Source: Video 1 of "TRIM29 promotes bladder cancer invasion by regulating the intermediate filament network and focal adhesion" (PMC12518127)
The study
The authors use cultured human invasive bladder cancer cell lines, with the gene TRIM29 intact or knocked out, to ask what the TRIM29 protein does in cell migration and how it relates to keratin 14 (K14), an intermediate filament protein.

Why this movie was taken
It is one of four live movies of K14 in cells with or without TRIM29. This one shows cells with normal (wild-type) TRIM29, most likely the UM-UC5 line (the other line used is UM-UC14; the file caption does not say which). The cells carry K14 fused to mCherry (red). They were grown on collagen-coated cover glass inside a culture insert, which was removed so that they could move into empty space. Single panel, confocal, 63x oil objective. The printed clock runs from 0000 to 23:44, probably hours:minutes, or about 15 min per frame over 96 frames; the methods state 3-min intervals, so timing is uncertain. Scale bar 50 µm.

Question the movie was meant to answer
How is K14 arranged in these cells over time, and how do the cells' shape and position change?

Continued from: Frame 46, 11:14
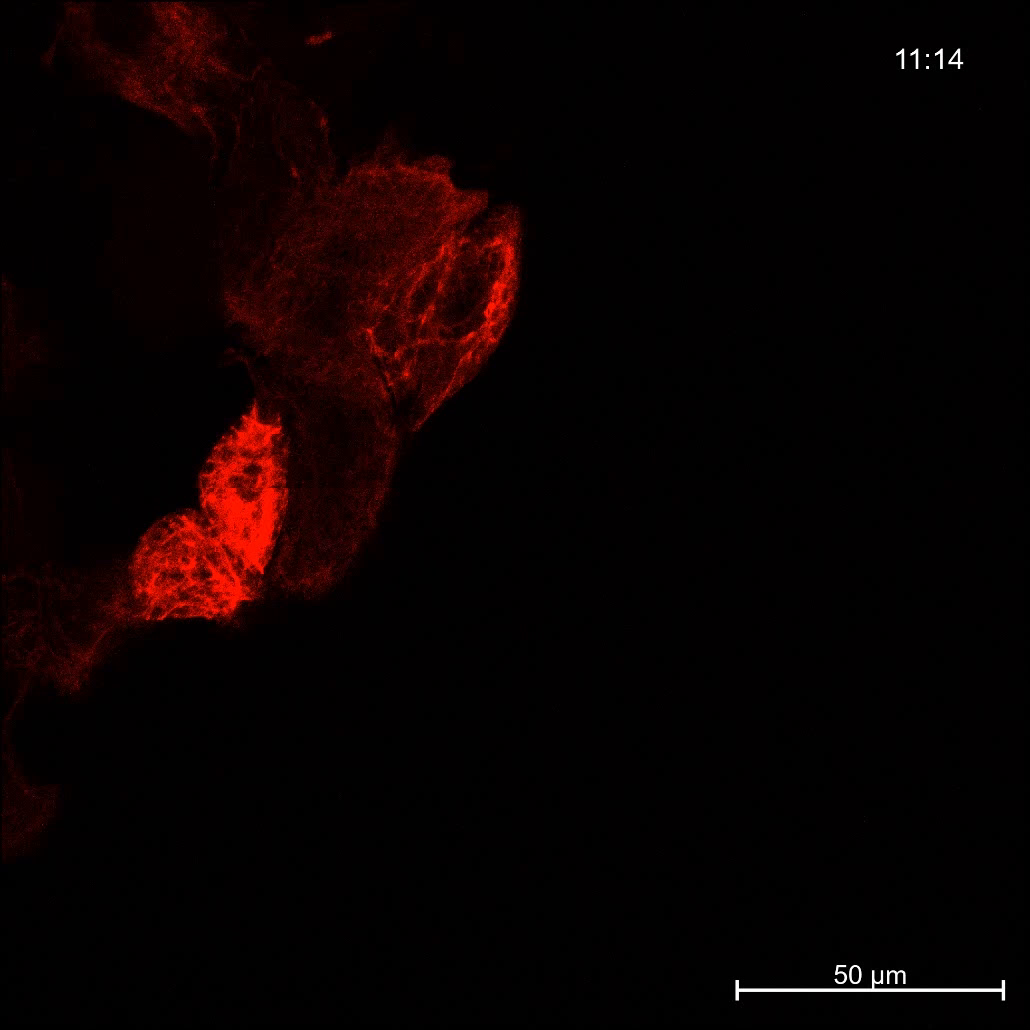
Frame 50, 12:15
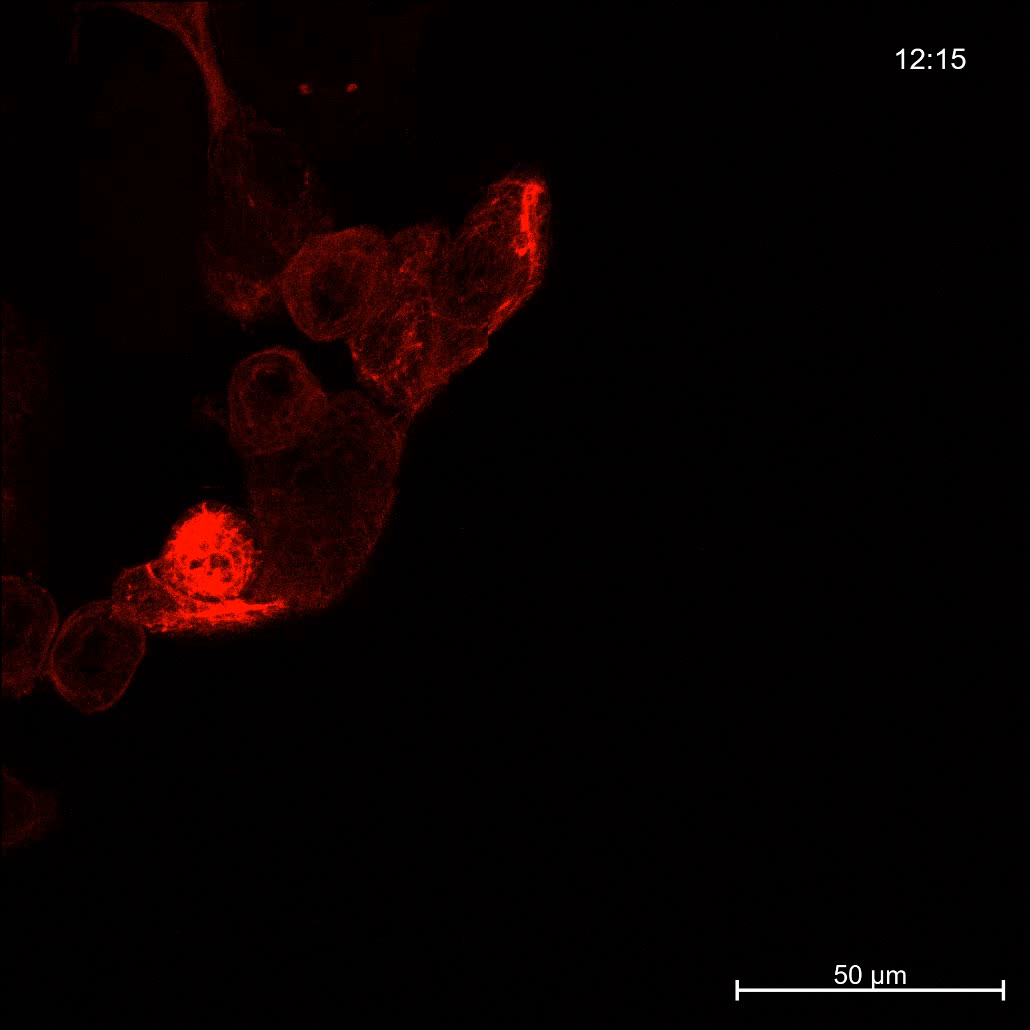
Two weakly labelled cells divide, making at least four divisions in this small group in about four hours. The cell behind the upper pair draws in by 11:44, leaving K14 as a broad peripheral band, and by 12:15 it is two separate daughters. The cell that had reached the lower pair withdraws its process by 11:44, rounds to a smooth shell, and also divides by 12:15, one daughter apparently restoring contact. The same K14 clearance in dim cells makes it unlikely that strong reporter expression caused it in the bright ones.

The upper sisters become distinguishable again: the outer one pushes its tip about 7 µm into free space with a thick K14 bundle along its leading margin, the inner one holding finer mesh.

The lower sisters diverge. One flattens, gathering K14 into parallel strands along open space; the other rounds and moves roughly 12 µm toward it, probably from weak adhesion or crowding, since a second mitosis so soon is unlikely.

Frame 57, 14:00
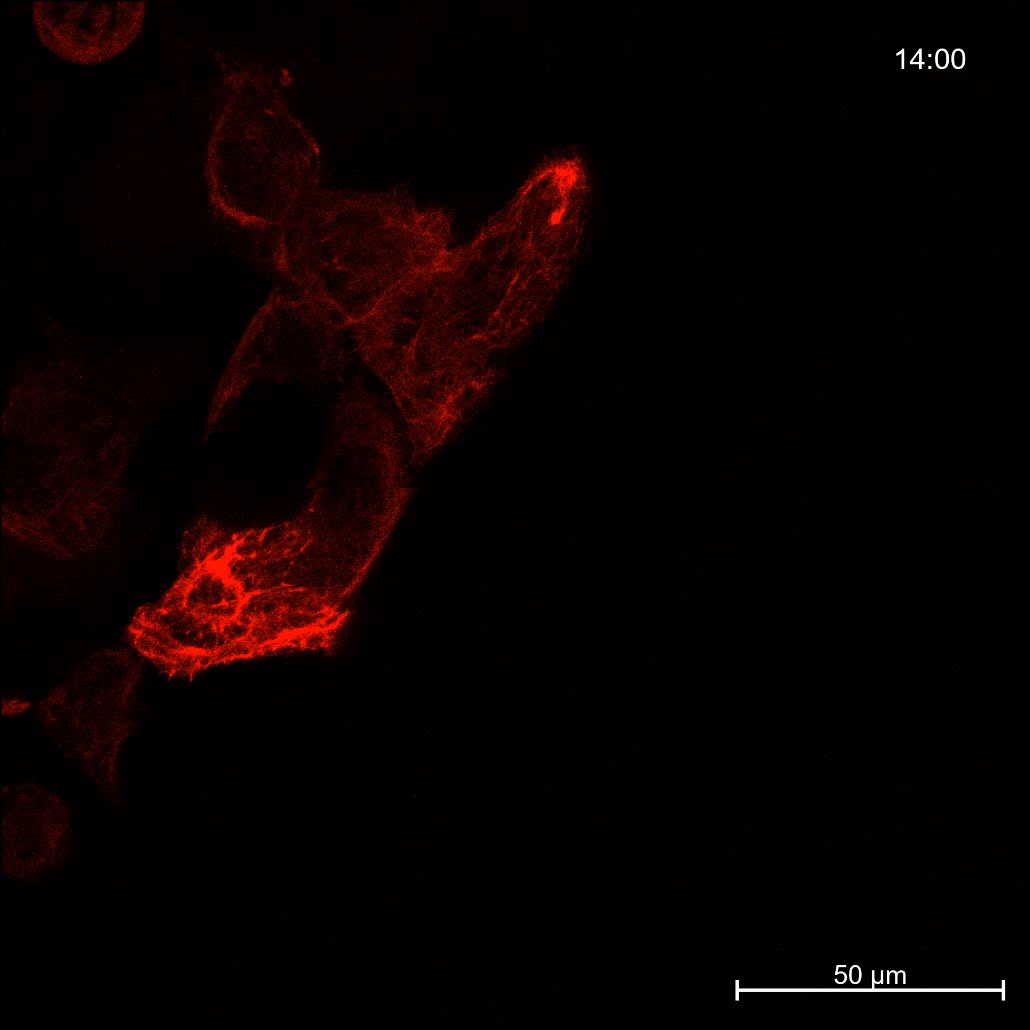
The recent daughters respread and rebuild filaments, and the rounded bright one resolves without dividing, which supports my view that it was not in a second mitosis. Its K14 begins to loosen by 12:30, sends strands toward the dim neighbour by 12:45, and by 14:00 forms a ring, probably perinuclear, with a dense focus beside it. K14 along the pair's free margin lengthens into a bristly band, its leading end moving about 12 µm, mostly before 13:44.

The upper outer daughter pushes its tip another 8–9 µm into free space while its front bundle shortens to a hooked cable. Front K14 is probably being compacted rearward as fine mesh fills the elongating body.

Between 13:44 and 14:00 a K14-free gap about 20 µm wide opens where two dim cells met, leaving the outer one a crescent. Contraction may have broken their contact, but an unlabelled cell pushing between them is also possible. Farther back, a cell withdraws its long process and rounds up, perhaps for mitosis; it has not visibly divided by 14:00.

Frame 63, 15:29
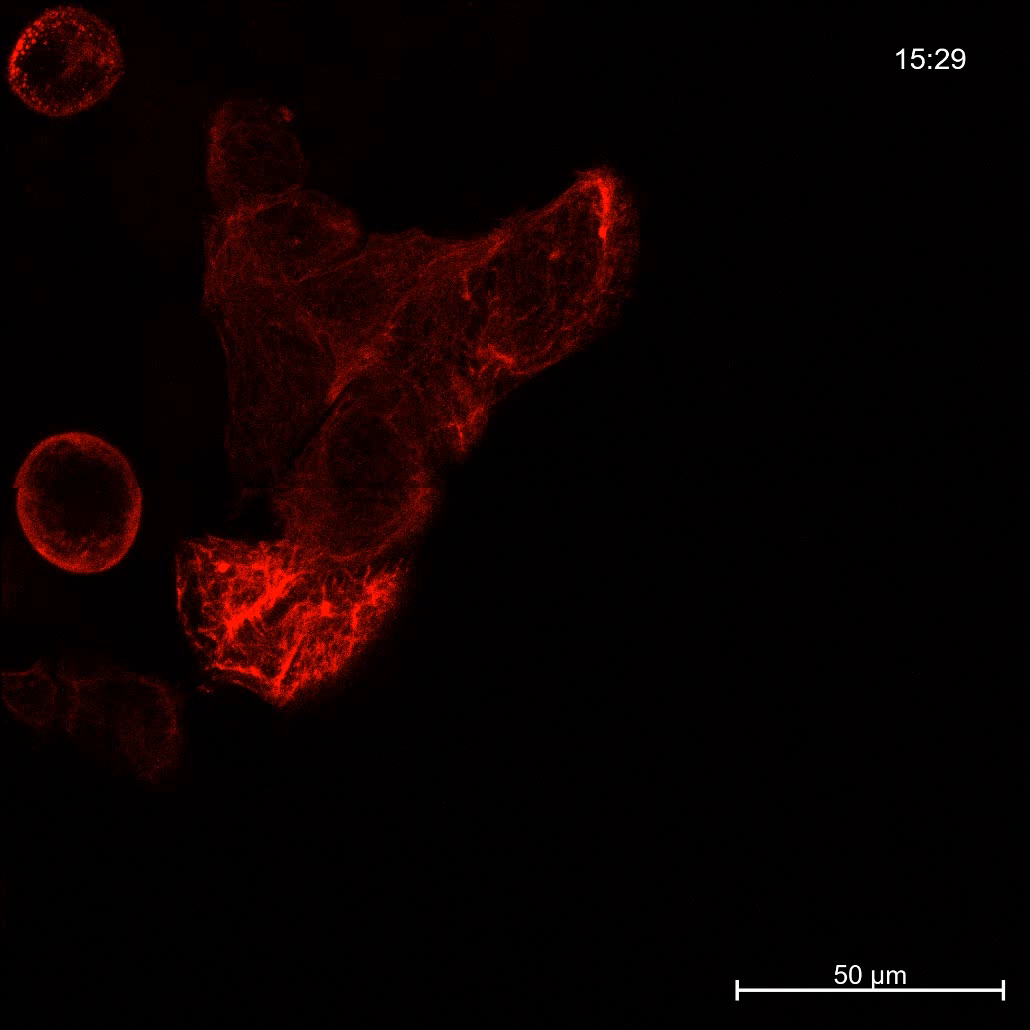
The group keeps proliferating and spreading outward, and the round gap between the dim cells closes in a way that points to a hidden division. A thin K14 rim encircles it as a clean circle by 14:14, it becomes two-lobed at 14:29, then shrinks, and fine K14 mesh fills it by 15:14. Its size and duration match the labelled mitoses here, so an unlabelled cell probably rounded, divided and flattened, pressing on its neighbours; mitotic cells in other epithelia deform adjacent cells [PMC4696517]. Neighbours simply respreading across a hole remains possible.

Behind the upper pair, a dim cell rounds by 14:29 and forms two daughters by 15:00, which are already respreading. Nearer the lower pair, another flat cell draws to a point at 15:14 and is a smooth K14 shell by 15:29, probably entering mitosis. The round cell farther back gains bright K14 specks from 15:00, probably keratin aggregates. It has not divided nearly three hours after rounding, against 45–60 minutes in the bright cells, so delayed mitosis or poor attachment is possible.

The bright lower pair moves about 10 µm outward. It leaves a bundled K14 tail that retracts by 15:00, after which its perinuclear ring gives way to coarse crossing bundles. The upper leader advances about 9 µm, its hooked cable redrawn as an arc behind a faint fringe.

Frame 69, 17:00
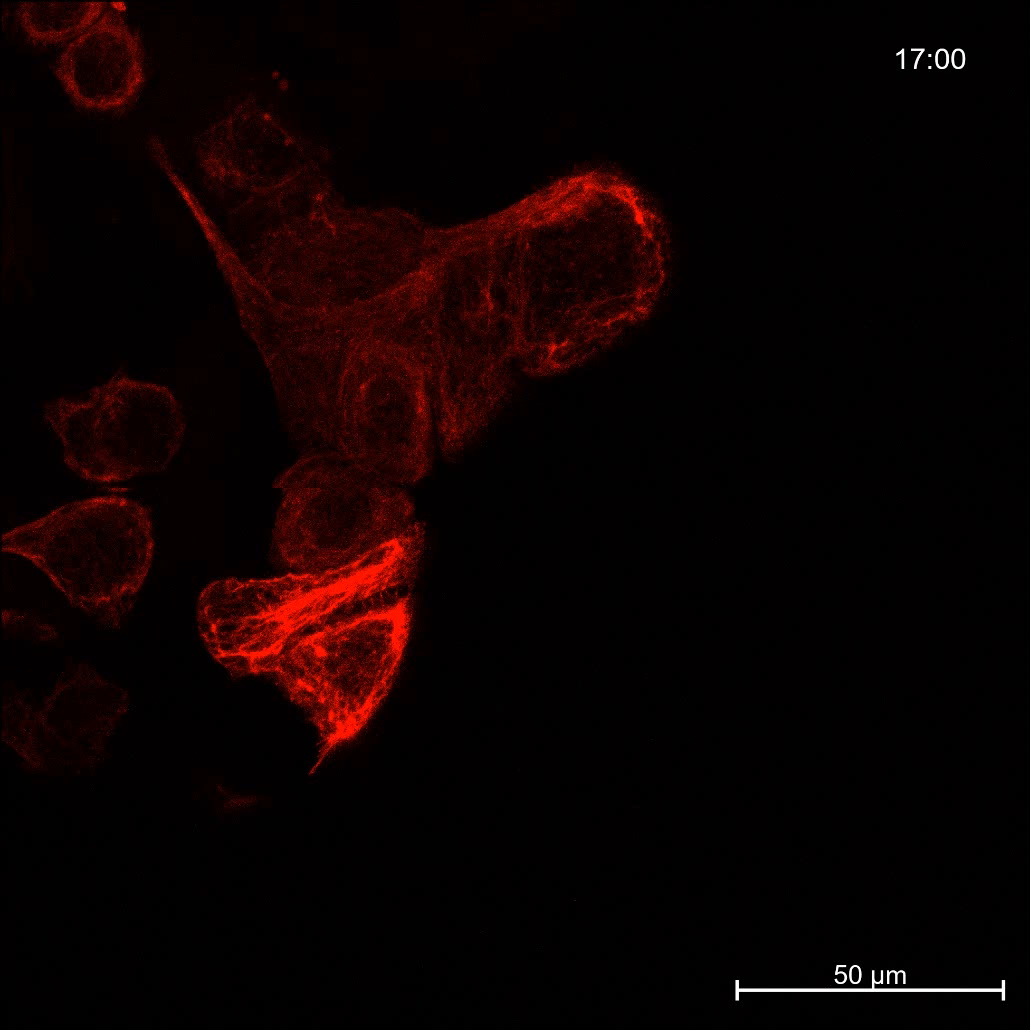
Three more dim cells complete or probably complete division, bringing the visible total to about eight. The cell nearer the lower pair furrows by 15:59, confirming my mitosis guess, and its daughters extend points by 16:45. The cell touching the bright pair rounds by 15:59 and divides by 16:29; one daughter flattens back against them. The speckled cell farther back is replaced by two smaller cells from 16:15, so delayed mitosis now looks likelier than poor attachment. Its specks give way to K14 rings, suggesting reversible mitotic aggregates.

In the bright pair, a rounded notch opens and deepens by 16:15, then becomes shallower by 17:00. A dim neighbour facing it hollows at the same time, and a small K14 crescent lies on the notch's far side from 16:29. An unlabelled rounded cell pressing on both therefore explains the notch at least as well as contraction between anchored corners. As it shallows, K14 aligns into thick bundles beside a narrow cleft, probably the sister boundary. Fine strands reach across it, perhaps at desmosomes.

The upper leader advances about 6 µm, its K14 arc broadening around a rounded front. Behind it, a cell draws in its side while its K14-rich tapered process lengthens rearward by roughly 14 µm, so this is more than a passively stretched tail.

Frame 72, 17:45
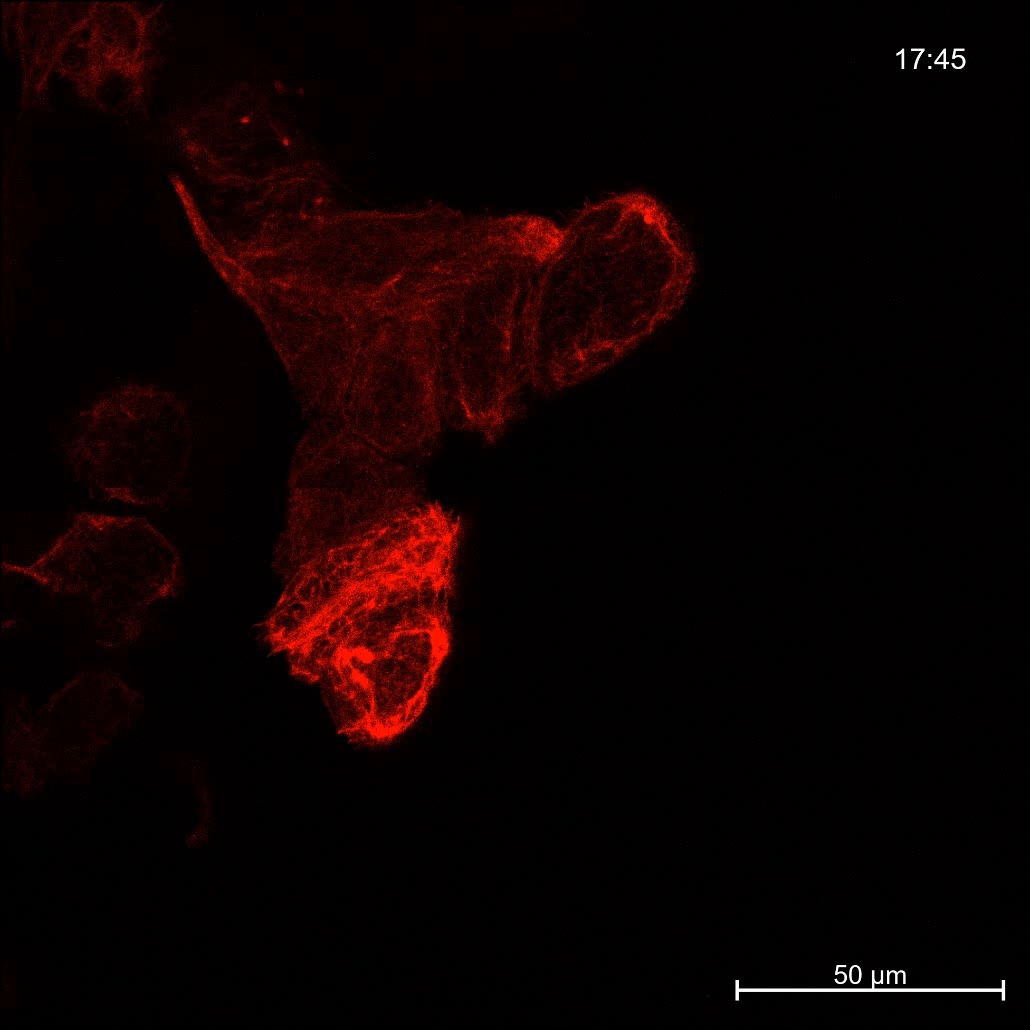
The bright pair takes another outward step, now with more rear retraction than front advance. Its leading side gains about 7 µm steadily, while its sheet-side end withdraws roughly 11 µm, mostly after 17:15, after the retraction fibre at its far corner disappears. The cleft fills with K14 by 17:29, perhaps as tightening sisters overlap or press together. One sister's parallel bundles open into a bristly mesh; the other gathers K14 into a dense clump and ring, probably perinuclear.

The cell behind the upper leader reverses its rearward extension, shortening its tapered process by about 8 µm after 17:15. The K14 cable along the leader's upper side also withdraws, leaving a blunt tip behind a new notch. That cable probably belonged partly to this follower, so I may have overassigned K14 to the leader; recoil of the leader's own tail remains possible. The leader itself advances about 4 µm.

Farther back, the two small cells exchange K14 rings for spreading strands by 17:29, as expected of daughters leaving mitosis.

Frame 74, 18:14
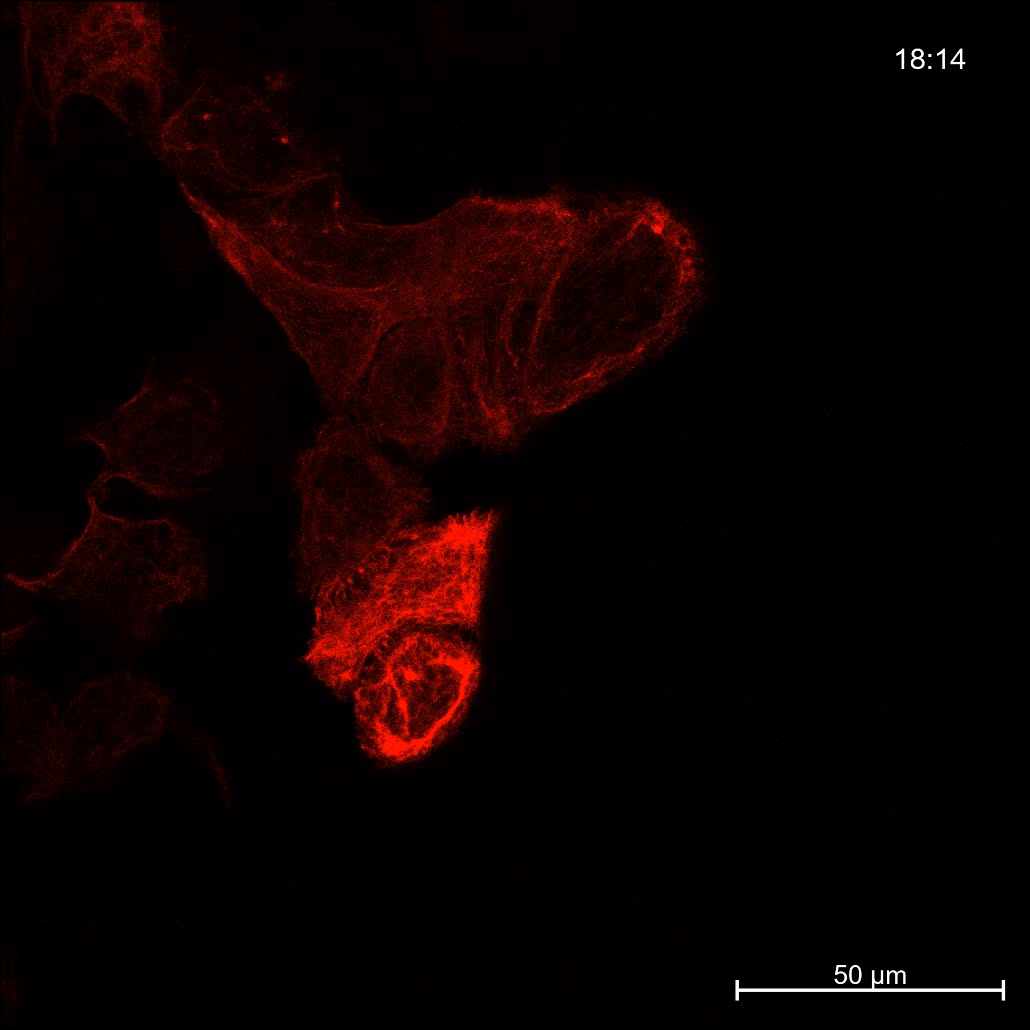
The bright sisters keep moving outward while the boundary between them opens. Their leading side advances about 7 µm steadily, and their sheet-side corner follows by about 9 µm, mostly after 17:59. Several dim cells behind shift by roughly 5 µm while the upper group moves far less, so collective movement or a local registration shift may contribute.

The inner sister's bundles merge into a dense mesh, concentrated at its forward corner. The outer sister tightens into an oval with a K14 ring and inner strands, and short K14 strands span the cleft. Similar short strands line the inner sister's border with its dim neighbour. These are probably filaments anchored at desmosomes, holding as the cell bodies contract.

The leader gains only about 2 µm as its K14 arc loosens into a bristly fringe. Its follower projects a point at 17:59 that broadens by 18:14, closing the notch as the dense K14 tip disperses. Renewed protrusion fits this better than continued cable recoil, so the retraction was brief.

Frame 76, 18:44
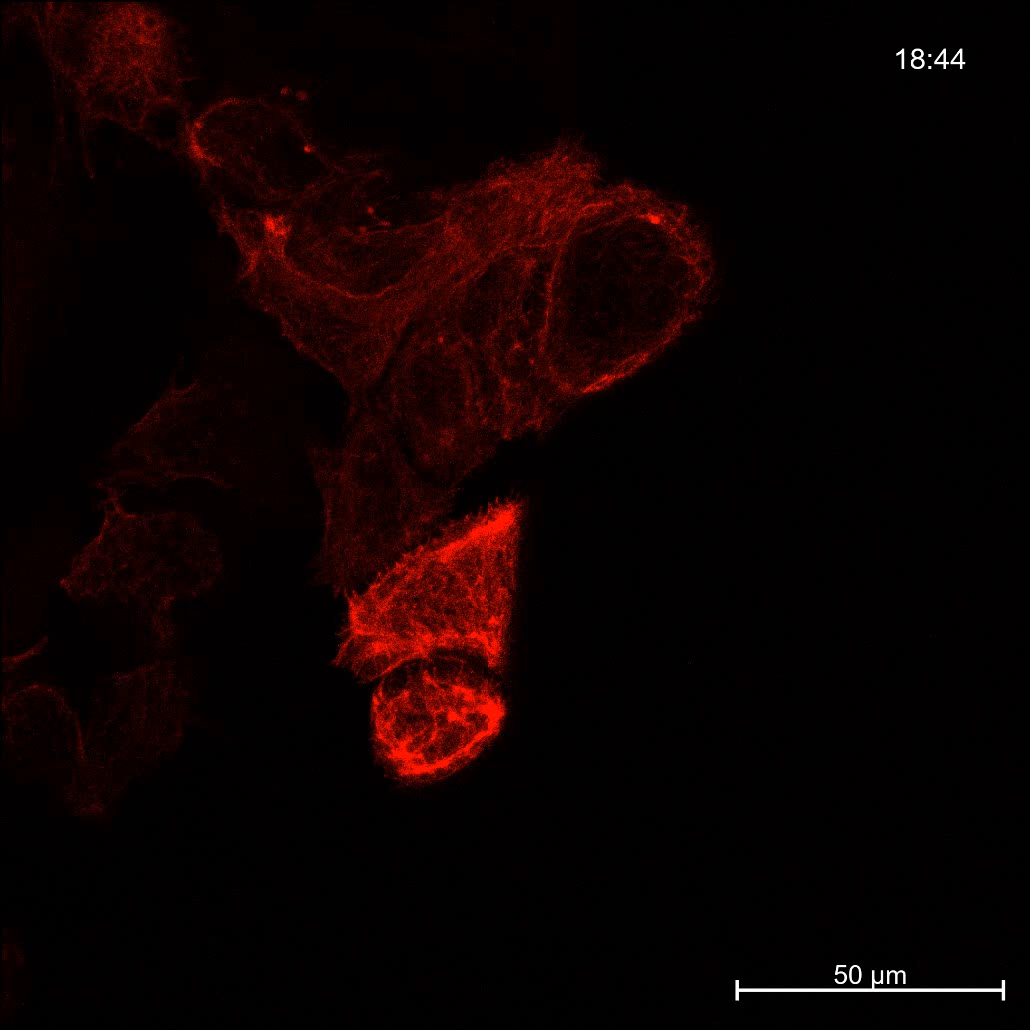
The bright sisters advance almost as a unit while the inner one puts its K14 under what looks like tension between corners. Its forward and sheet-side corners each gain about 5 µm, so front and rear are now matched. Its dense mesh opens inside as K14 gathers into a straight, bristled cable along the neighbour-facing side. Contraction between anchored corners probably aligns existing filaments there, with the bristles perhaps at desmosomes. The outer sister's ring breaks into coarse branches, and the cleft persists.

The upper follower now protrudes beside the leader, its bristly K14 front gaining about 8 µm while its tapered rear retracts similarly and collapses into a K14 clump, as expected of recoil after release. The leader's tip gains under 2 µm as K14 borders a clearer oval, perhaps its nucleus or early rounding.

Dim cells behind shift unequally and withdraw tails, which makes the registration shift I considered less likely than active movement.

